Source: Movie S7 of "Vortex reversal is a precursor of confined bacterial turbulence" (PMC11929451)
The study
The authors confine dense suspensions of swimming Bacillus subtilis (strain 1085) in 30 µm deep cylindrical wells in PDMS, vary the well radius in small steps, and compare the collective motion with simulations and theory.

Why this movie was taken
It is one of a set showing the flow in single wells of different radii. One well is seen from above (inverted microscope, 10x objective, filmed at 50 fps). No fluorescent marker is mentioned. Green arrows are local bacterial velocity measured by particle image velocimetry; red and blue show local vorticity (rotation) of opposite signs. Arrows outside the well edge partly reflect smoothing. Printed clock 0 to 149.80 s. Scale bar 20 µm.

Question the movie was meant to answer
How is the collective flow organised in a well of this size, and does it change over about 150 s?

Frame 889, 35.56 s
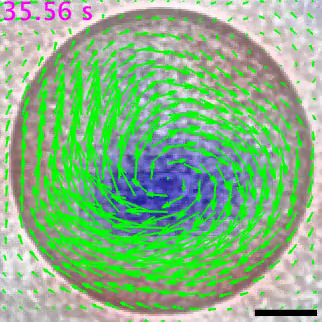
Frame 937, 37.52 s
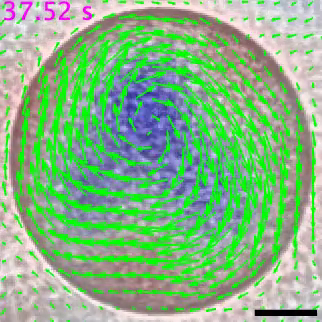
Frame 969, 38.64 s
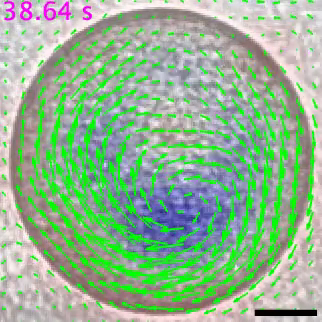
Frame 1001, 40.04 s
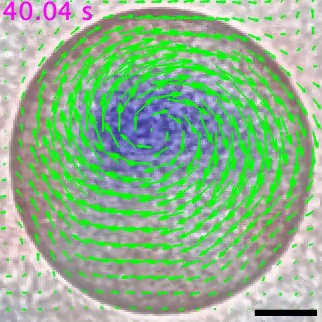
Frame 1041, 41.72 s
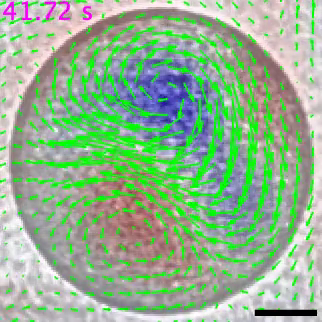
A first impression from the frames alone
An off-centre vortex core makes about one circuit in its own rotation sense, including a hop across the well through a crescent-shaped state. Frames show one clockwise circulation with its core at the upper left (37.52 s), then a weak, hollow-looking middle with vorticity spread in a crescent (38.36-38.64 s), then a core at the bottom and finally back at the top (40.04 s), with no opposing swirl inside. A counterclockwise vortex also moved counterclockwise at 115.08-116.48 s. Inference: an off-centre mode rides on the main rotation and turns with it, so the rotation sense is kept while the centre is not. The hop suggests a wave or mode superposition rather than a solid core being carried. The background does not describe this core travel.

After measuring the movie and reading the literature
Off-centre swirl cores drift with their own rotation
In the four small wells of swimming bacteria measured here, the off-centre core of the swirl tended, noisily, to move around the well in the direction the swirl turned, most clearly in the one well the authors call a stable vortex.

Three tests that would settle the cause could not be run: tracked cells or raw velocity fields, finer time steps at the hop, and the authors' own simulation movies. One that I could run, a coarse simulation of the published equation, came out against the simplest mechanism.

A dense bacterial suspension in a round well often forms one large swirl with its centre off the middle. The first reader saw a centre make about one circuit in the swirl's direction. That is correct for this one event: between 37.52 and 39.76 s the core moved about 320 degrees clockwise while the swirl stayed clockwise. In the hop, the one-sided part of the vorticity nearly vanished at 38.08 s while a two-sided part remained, and the core reformed opposite. The core then stayed near the top rather than circling on.

To see whether this was chance I followed the phase of the one-sided mode in this and three other wells. By lag phase it travels with the net rotation in 4 of 4: 78 deg/s at R=44.6, 40 at R=46.7, 19 here and 20 in the smallest, with intervals excluding zero. A second test, step against net vorticity, passes in 2 of 4 (here and R=46.7); at R=44.6 the rotation hardly varies, which weakens that test. The R=44.6 well, presented as a steady single vortex, shows 32 net turns in 150 s, but it never reverses, so alone it cannot separate following the swirl from a fixed handed bias. Net turns in two reversing wells are more clockwise than their integrated vorticity predicts.

Phase memory lasts about a second, so this is a biased wander with occasional circuits, not a mode that rides round steadily. Here the rate rises with vortex strength (3 to 42 deg/s); within the R=44.6 well it does not.

The cause is untested. The paper's amplitude equation contains an advective term that should turn the one-sided mode (Eq. 8), yet in my run that mode was almost stationary in a steady vortex and on average retrograde during reversals. Carriage by the fluid remains open: the spectral peak at R=44.6 (0.88 rad/s) matches the published central rotation of about 0.9 rad/s.

The paper reports amplitudes and removes phase; I found no core-travel statement in what I read, though some SI figures were not viewed. Searches of open papers found no earlier bacterial report. Precession of a displaced vortex is familiar in ordinary fluids, so I call this a new case of a known kind.

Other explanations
1. Random wandering with one lucky circuit: lag-phase CIs exclude zero in 4 of 4 wells, but the correlation test passes in only 2 of 4. 0.1 for the other-well claim as a whole.
2. Carriage of a lump of vorticity or cells by the fluid: open. At R=44.6 the published mean rotation is about 0.65 rad/s at r=24 um and 0.9 at the centre (read off Fig. 2A). The short-lag n=1 rate is 1.36 rad/s, but its spectral peak is at 0.14 Hz, 0.88 rad/s, which is no faster than the centre; PIV smoothing also lowers the published rotation. The hop argues against a rigid core, in one event. 0.4.
3. The published deterministic model as it stands: my 96x96 run gives an n=1 rate of 0.14 of core rotation at R=5.2 and on average retrograde at R=5.6 (rate/Omega about -1; 0.33 of steps with rotation), n=2 prograde. Coarse grid and simplified wall limit this. 0.2 as a full account.
4. Constant clockwise or counterclockwise drift from optics or display, rather than sense-following: the shifted-sign null is near zero in the three reversing wells, but net clockwise drift in sm05 and sm02 shows some handed bias may add. Sm04 never reverses and cannot exclude a handed bias alone. 0.1.

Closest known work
Nearest, and the only paper opened: PMC11929451 (the source). Same wells, reversals, and n=0,1,2 coupling. Left as new: the sense and rate of n=1 phase travel in its own movies, including the well called stable.
Not opened, seen only as search openings: PMC6203773 (B. subtilis vortex lattices set by pillars; no core travel in the opening), PMC8463610 (generalized Toner-Tu vortex crystals; same model family, other geometry), PMC5507919 (active nematic on ellipsoids with a rotating state; nematic), PMC5095218 (semen vortex in an annulus with oscillating rotation; no free core), PMC4468820 and PMC11480405 (magnetic vortex cores; analogy only).
Eight searches found no bacterial core-precession report; they match PMC titles and abstracts only. That a displaced vortex in a round container precesses in its own sense is recalled fluid dynamics, not looked up.

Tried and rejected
Results against the reading: (1) step-vorticity correlation within null in sm04 (0.02) and sm02 (0.11); (2) net turns in sm05 (-4.6) and sm02 (-5.5) are clockwise although integrated vorticity ends near or slightly above zero; (3) no rate rise with strength in sm04; (4) sm04 spectral peak 0.14 Hz (50 deg/s) is slower than the 78 deg/s short-lag rate, so the period is 4.7 s by net turns (32 in 150 s) or about 7 s by peak; (5) plain with/against step fractions are modest: 0.62 main, 0.59 sm02, 0.66 sm05, 0.73 sm04; (6) sm02 rate at weak rotation is not nil (17, 13 deg/s); (7) clean single-vortex steps are few in main (12) and too few in sm02 (4); (8) simulation opposes n=1 sense.
Discarded: a check, numerically unstable in all three runs; a check re-symmetrised the field and gave a steady vortex at R=5.2 and five reversals at R=5.6. The shifted-sign null is uninformative for sm04. In a check the noisy lambda 9 and 4.2 runs gave similar n=1 rates (0.14 and 0.10 of core rotation). File numbering does not match captions. No PIV attempted: arrows cover the image.

